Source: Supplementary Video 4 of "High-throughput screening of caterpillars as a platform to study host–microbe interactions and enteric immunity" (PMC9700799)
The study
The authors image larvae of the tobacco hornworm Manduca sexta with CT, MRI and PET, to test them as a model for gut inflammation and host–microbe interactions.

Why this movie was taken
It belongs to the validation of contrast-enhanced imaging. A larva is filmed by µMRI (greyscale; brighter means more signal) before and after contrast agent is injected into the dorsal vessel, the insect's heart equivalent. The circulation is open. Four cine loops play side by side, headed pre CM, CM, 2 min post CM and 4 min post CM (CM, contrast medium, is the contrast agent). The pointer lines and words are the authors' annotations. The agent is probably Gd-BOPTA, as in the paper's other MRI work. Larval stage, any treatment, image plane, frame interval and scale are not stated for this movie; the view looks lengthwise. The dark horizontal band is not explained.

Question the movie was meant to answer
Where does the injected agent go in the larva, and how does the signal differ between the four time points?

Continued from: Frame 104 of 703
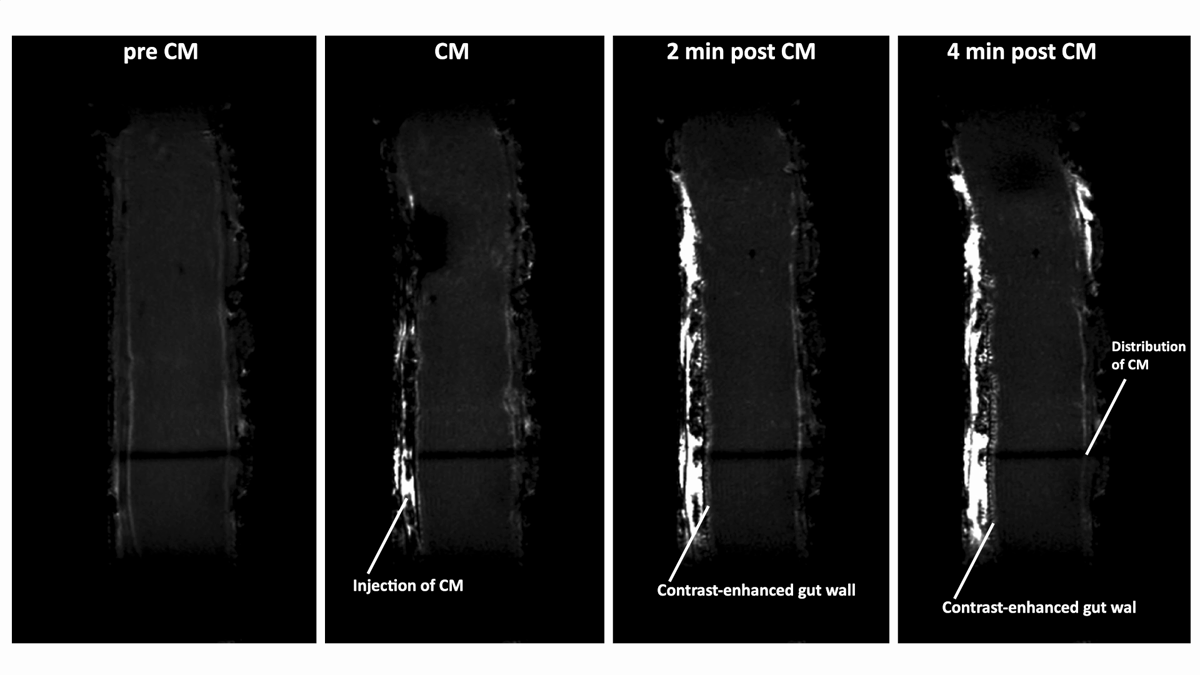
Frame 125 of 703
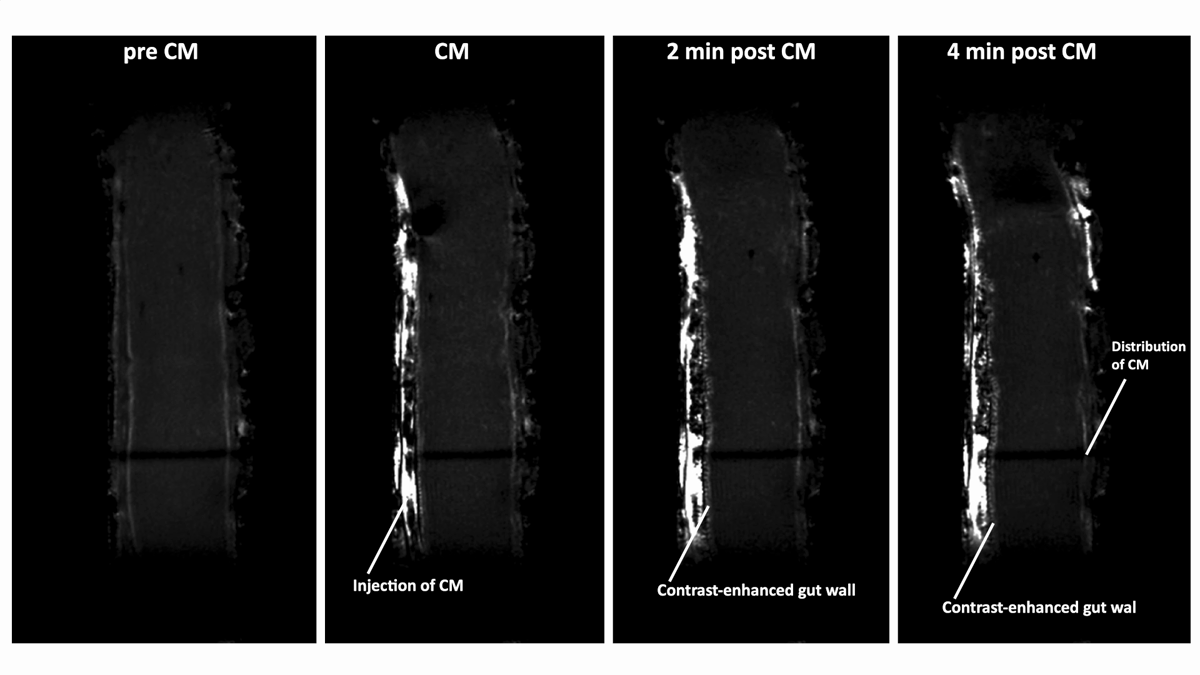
Hemolymph fills the injected flank by brightening several lengthwise streaks that widen and merge, so no single sharp front sweeps along the body. In the CM loop, a bright patch forms ahead of the signal void, then the gap beside the void narrows until enhancement runs almost unbroken from the injection site toward the probable head. The void contracts to a rounded spot at the gut edge but does not visibly block filling beyond it, so a bubble plugging the vessel is unlikely; a bubble beside the stream or concentrated agent remains possible.

The gut border beside this filled flank mostly lacks the distinct beading seen at 2 min. Agent probably reaches the vessel and neighbouring sinuses first, then seeps among the gut wall's folds.

At 4 min, the larva bends again as the head-end injected flank thins and the opposite-flank line lengthens tailward. This repeats the earlier pass, so it adds no independent evidence for drainage. The lumen remains unenhanced.

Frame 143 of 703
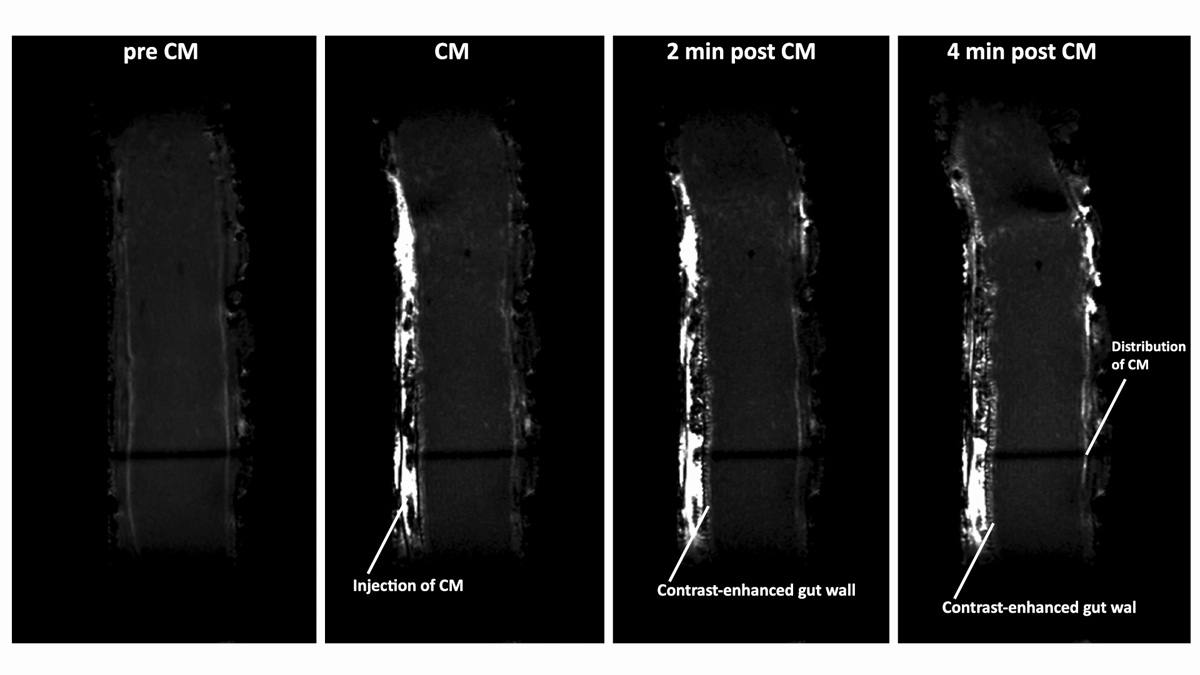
The hemolymph again delivers agent tailward along the flank opposite the injection, but this closely repeats the passage ending at frame 81, so it is almost certainly the same recording. In the 4 min loop, the line grows in patches over several steps, and a thin trace strengthens beside the distribution pointer and just beyond the dark band. The injected flank stays thin near the bend yet bright tailward, so body movement still cannot be separated from drainage.

During injection, the signal void keeps a dark core at the gut edge for most of this stretch, then fades to a smudge over its last few images as agent fills the probable head end into a solid band. So long a dwell followed by a quick fade fits a bubble leaving the image plane slightly better than steady dilution, but does not exclude dilution. Faint banding beside the void points to magnetic distortion.

The 2 min opposite-flank streak also appears, vanishes and returns brighter, which fits agent already present there but intermittently sampled, or pulsed flow. The lumen shows no gradient of signal from the gut wall.

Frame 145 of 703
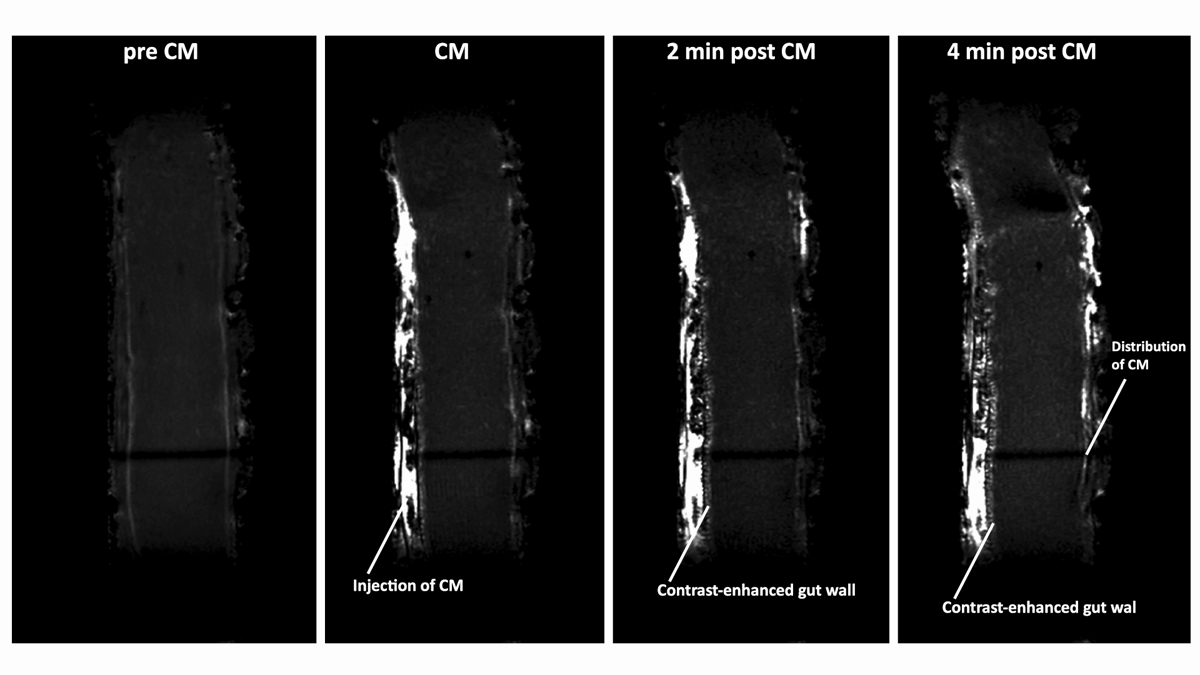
The hemolymph appears to hold agent in separate pockets along the opposite flank, with no single front advancing tailward. In the 4 min loop, the segment just headward of the dark band brightens in one step and stays bright, while the thin trace beyond the band does not strengthen and looks slightly weaker. Agent flowing steadily past the band should have brightened both, so body movement changing which haemocoel spaces lie in the image plane probably contributes. The larva keeps its bend, and the injected flank shifts between streaks without emptying.

During injection, the smudge left by the signal void nearly disappears and faint spots mark the opposite flank near the probable head; at 2 min, the streak there thickens tailward. All of this matches the pass around frame 84, so it is almost certainly the same recording and not new evidence for circulation. The lumen remains unenhanced beside the beaded gut wall.

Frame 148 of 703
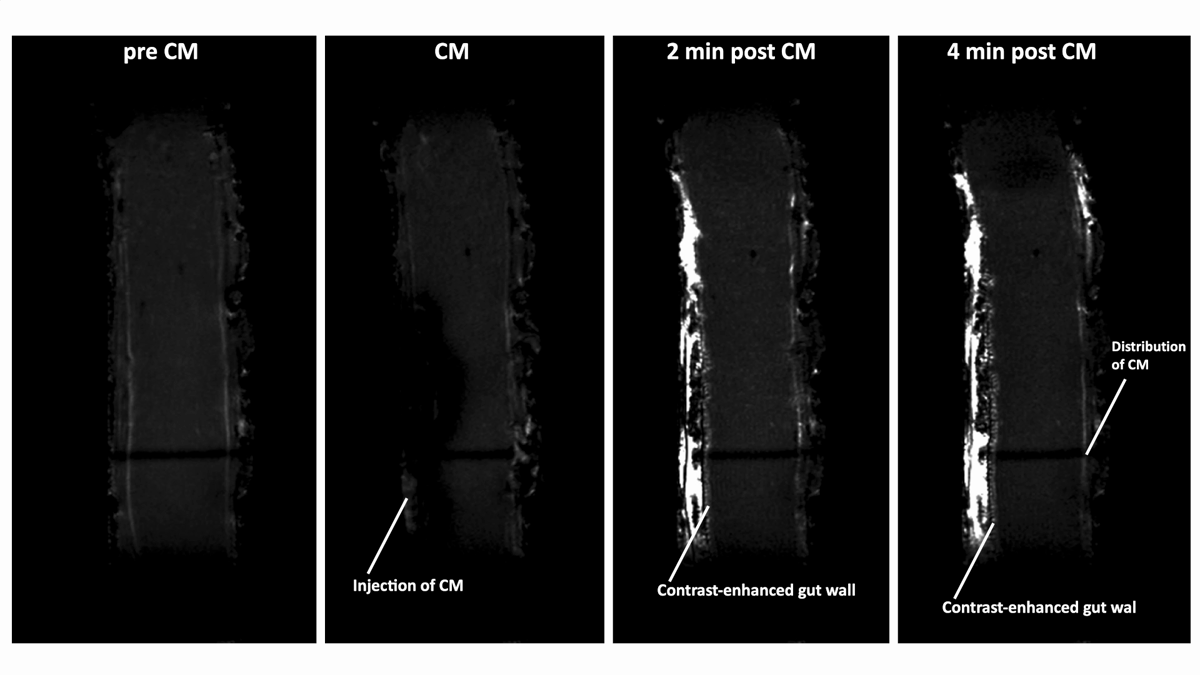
The hemolymph has not cleared the agent; the cines have almost certainly restarted. The 4 min larva straightens and its opposite-flank line shortens to the probable head end. Just after, the CM flank loses its enhancement and the 2 min opposite-flank streak shrinks to spots.

The restart lets the loops be compared at their openings. The opposite flank carries essentially no strong enhancement in the CM loop, small spots at 2 min and a bright line at 4 min. The late 2 min streak also resembles the opening 4 min line, as expected if agent gradually reaches that side from the head end. This supports slow distribution through the haemocoel better than the replayed motion within any one loop.

In the CM loop, the signal void runs from mid-body tailward past the injection pointer to the end of the view, with only dim tissue showing at the pointer. Undiluted agent near its entry could suppress signal this way, but injected air or a withdrawn needle could too. The gut lumen shows no clear enhancement.

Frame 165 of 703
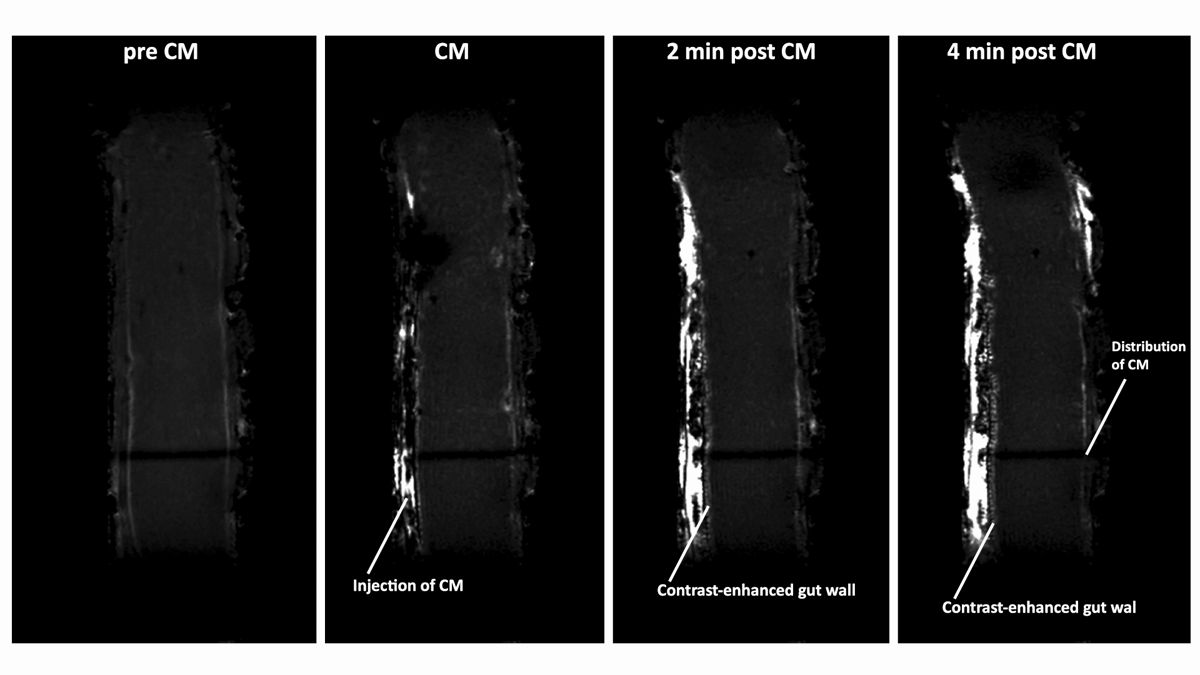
The hemolymph is again carrying the early bolus headward, in what is almost certainly another replay, but this pass shows the order of filling more clearly. In the CM loop, agent first brightens at the injection site just as the tailward end of the signal void clears. A single streak there becomes several parallel ones, probably hemolymph channels along the vessel. The void moves steadily headward as rounded lobes, which close on each other and become one compact spot. A bright patch begins to appear ahead of it while the lobes are still separate, about when mid-body streaks first brighten behind it, so agent probably passes beside the void. Rounded lobes that keep their edges while agent brightens behind them fit air bubbles slightly better than concentrated agent.

Small spots on the opposite flank flicker at changing places, one near the dark band while agent is still bright only around the injection site. They are more likely shifting body-wall tissue than early arrival.

At 4 min, the larva starts to bend and the opposite-flank line stays mainly near the probable head. The gut lumen remains unenhanced.

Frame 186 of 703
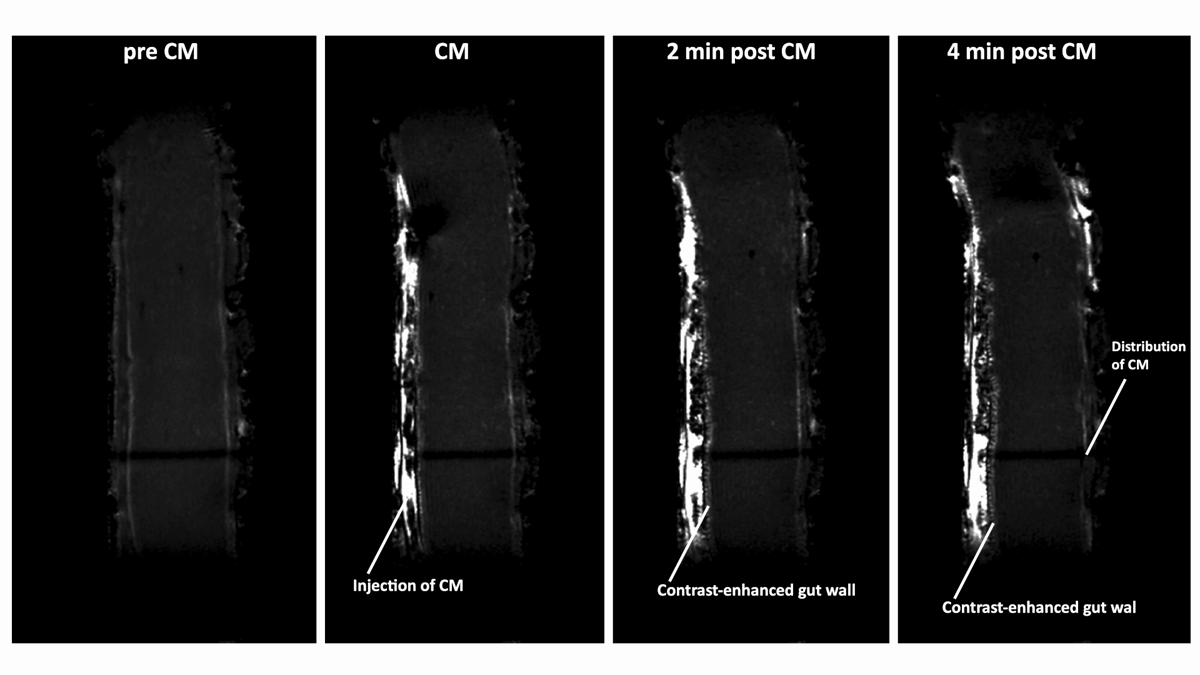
The hemolymph again fills the injected flank after a brief stutter, repeating the earlier pass and so adding no independent evidence of flow. In the CM loop, the patch ahead of the signal void dims while the mid-body streaks behind it hold steady and the injection site stays brightest. Signal then rises ahead of the void, just behind it and along mid-body at nearly the same time, merging into an almost continuous band. A bolus held up beside the void should fill the near side first, so vessel or sinus tissue shifting back into the image plane probably explains much of the rise, with continued delivery adding to it.

The void moves slightly headward and becomes rounder without stopping enhancement beyond it. Because the patch ahead dims and returns, its first appearance alone does not prove that agent had already passed the void.

At 4 min, the injected flank thins as the bend deepens, abruptly at mid-body and then toward the bent end, and the opposite-flank line lengthens slightly tailward. The 2 min flank barely changes, and the gut lumen remains unenhanced.

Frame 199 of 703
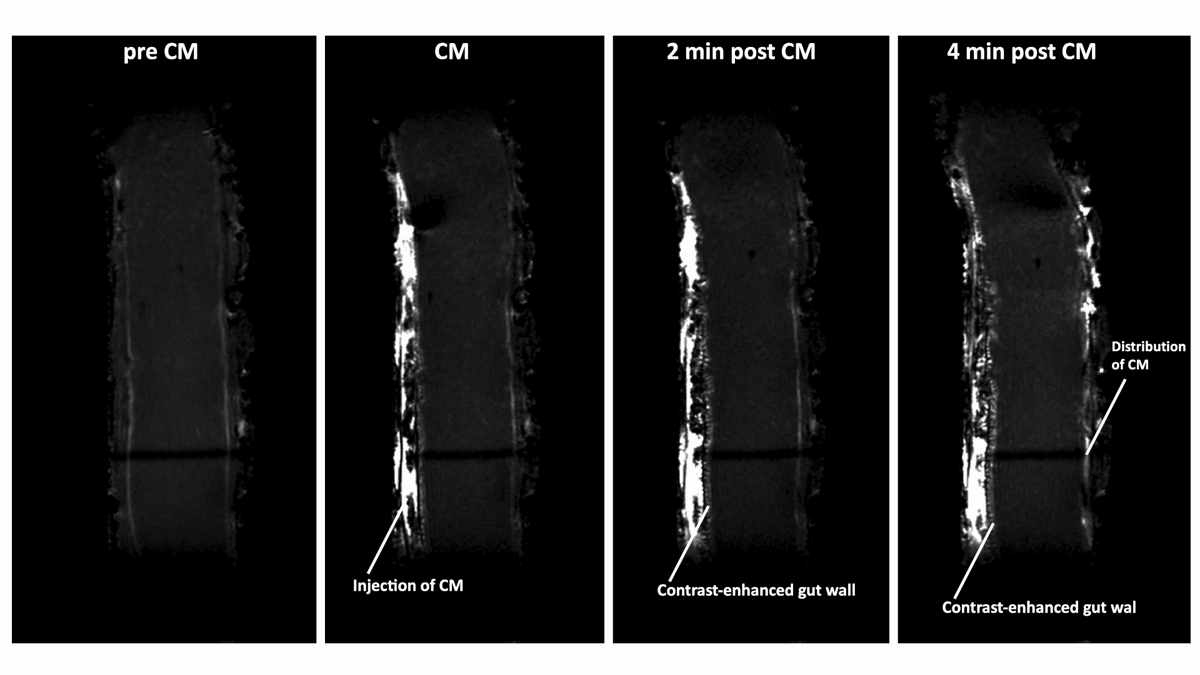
The hemolymph still holds agent along the opposite flank at 4 min, but in this replay the line extends only slightly tailward. It breaks into segments, and a patch brightens at its tailward end, closer to the gut border than the segments before it, with a faint thread continuing toward the dark band. Agent is probably entering haemocoel spaces beside the gut, although a larva rolling in the plane could reveal spaces already filled.

Movement has direct support here: as the bend deepens, a faint mottled arc crosses the gut near the bend, then fades. This is probably a fold of gut wall cutting through the plane, or motion ghosting, and not agent entering the lumen. The injected flank thins over the same stretch while its tailward part stays bright, so local tissue displacement explains this better than general clearance.

During injection, agent merges into a solid patch just tailward of the persistent signal void. At 2 min, an opposite-flank spot flares and fades, so it is not accumulation.

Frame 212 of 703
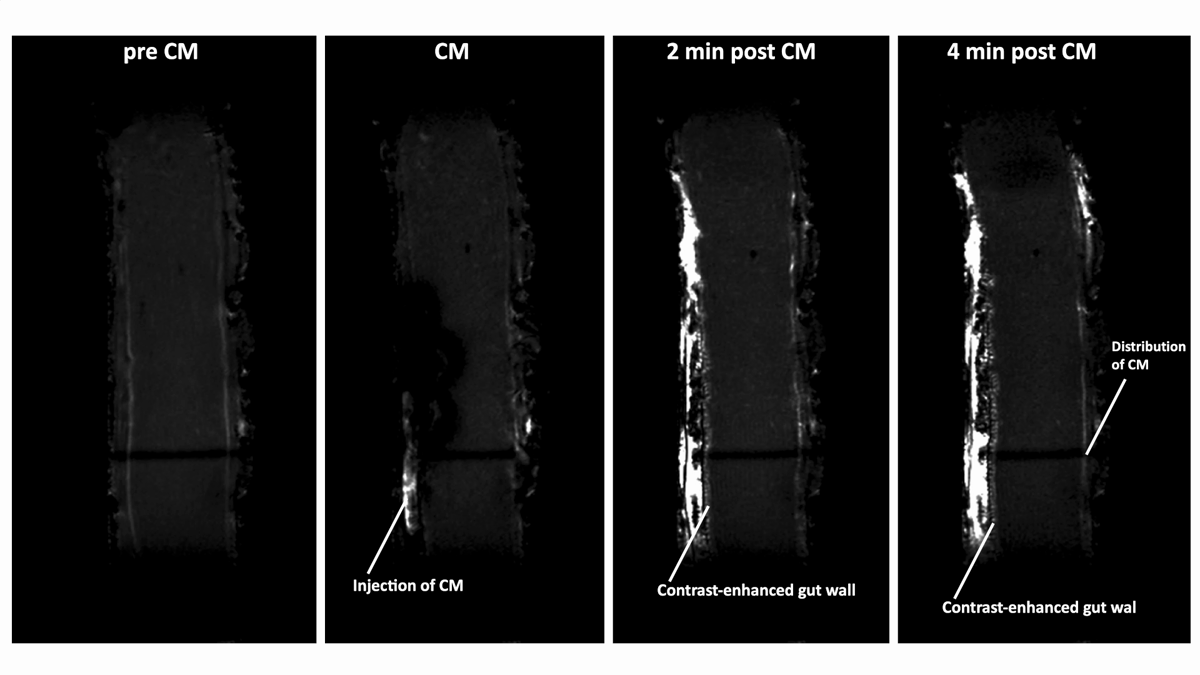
The hemolymph is shown again at the start of delivery, almost certainly because the cines have restarted. For most of this interval all four views hold one unchanging image, which is a pause in the replay and not stalled flow. They then jump back before the CM void has faded, so this pass omits the late stage of filling. The 4 min larva is straight, with its opposite-flank line back near the probable head, so the agent has not really cleared.

In the CM loop, agent forms a single streak along the vessel or an adjoining sinus, brightest at the injection site and fading just headward of the dark band. A lobed signal void lies ahead, while the flank beyond it remains unenhanced. A concentrated bolus mixing with hemolymph should probably brighten at its leading edge too, yet no bright rim appears there. Air entering ahead of the agent therefore fits better, though concentrated agent is not excluded. Faint arcs inside the void could be magnetic distortion around bubbles or surviving gut signal.

An opposite-flank spot shines near the dark band before agent has visibly travelled headward, so it is probably body-wall tissue or a local effect. The gut lumen remains unenhanced.

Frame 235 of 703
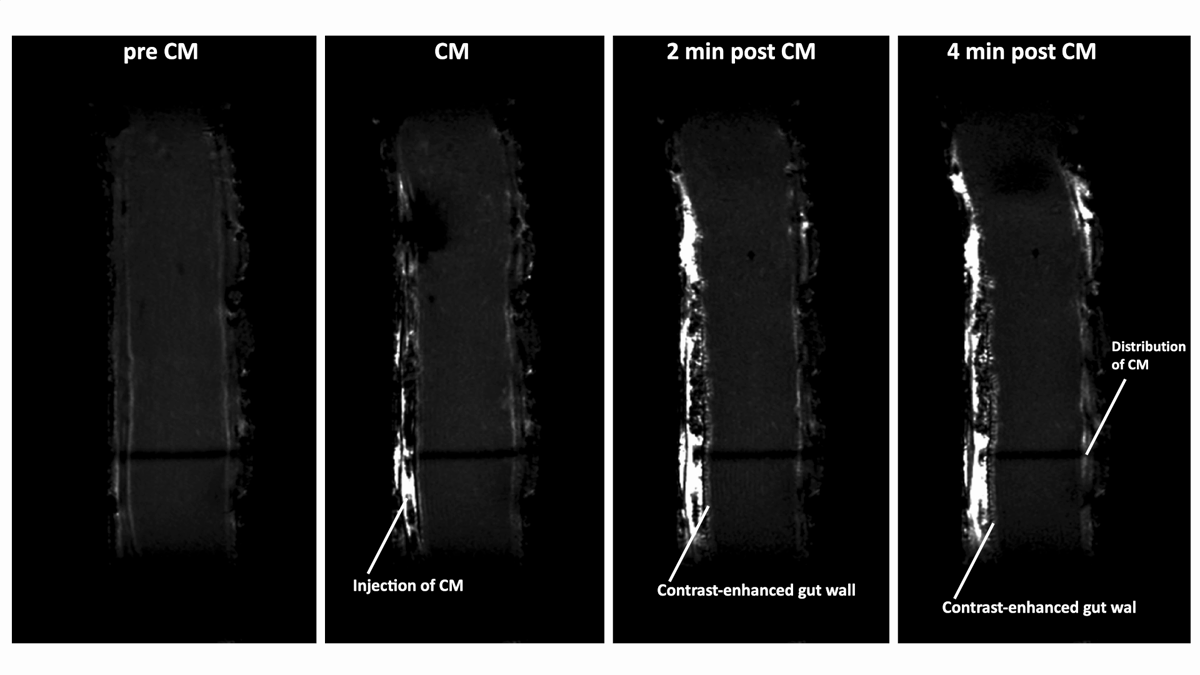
The hemolymph is again carrying the early bolus headward in a replay of the same recording, and this pass shows how the signal void travels. In the CM loop, the void becomes two rounded lobes that drift headward together, at first keeping roughly the same spacing. The tailward lobe then closes on the leading one until a single, smaller void remains, which continues more slowly. Two separate objects carried by a common stream and then merging would do this, so air bubbles are favoured over one pocket of concentrated agent.

A bright patch appears ahead of the void while the lobes are closing, and it strengthens along with mid-body streaks as they become one. Bubbles merging could free a channel, but tissue shifting through the plane is as likely, since the patch ahead then dims while the mid-body streaks hold, before lengthwise streaks extend. Faint mottling inside the opposite gut edge appears and fades, so it is probably motion-related, not agent entering the lumen.

At 4 min, the larva begins bending again and its opposite-flank line changes little.

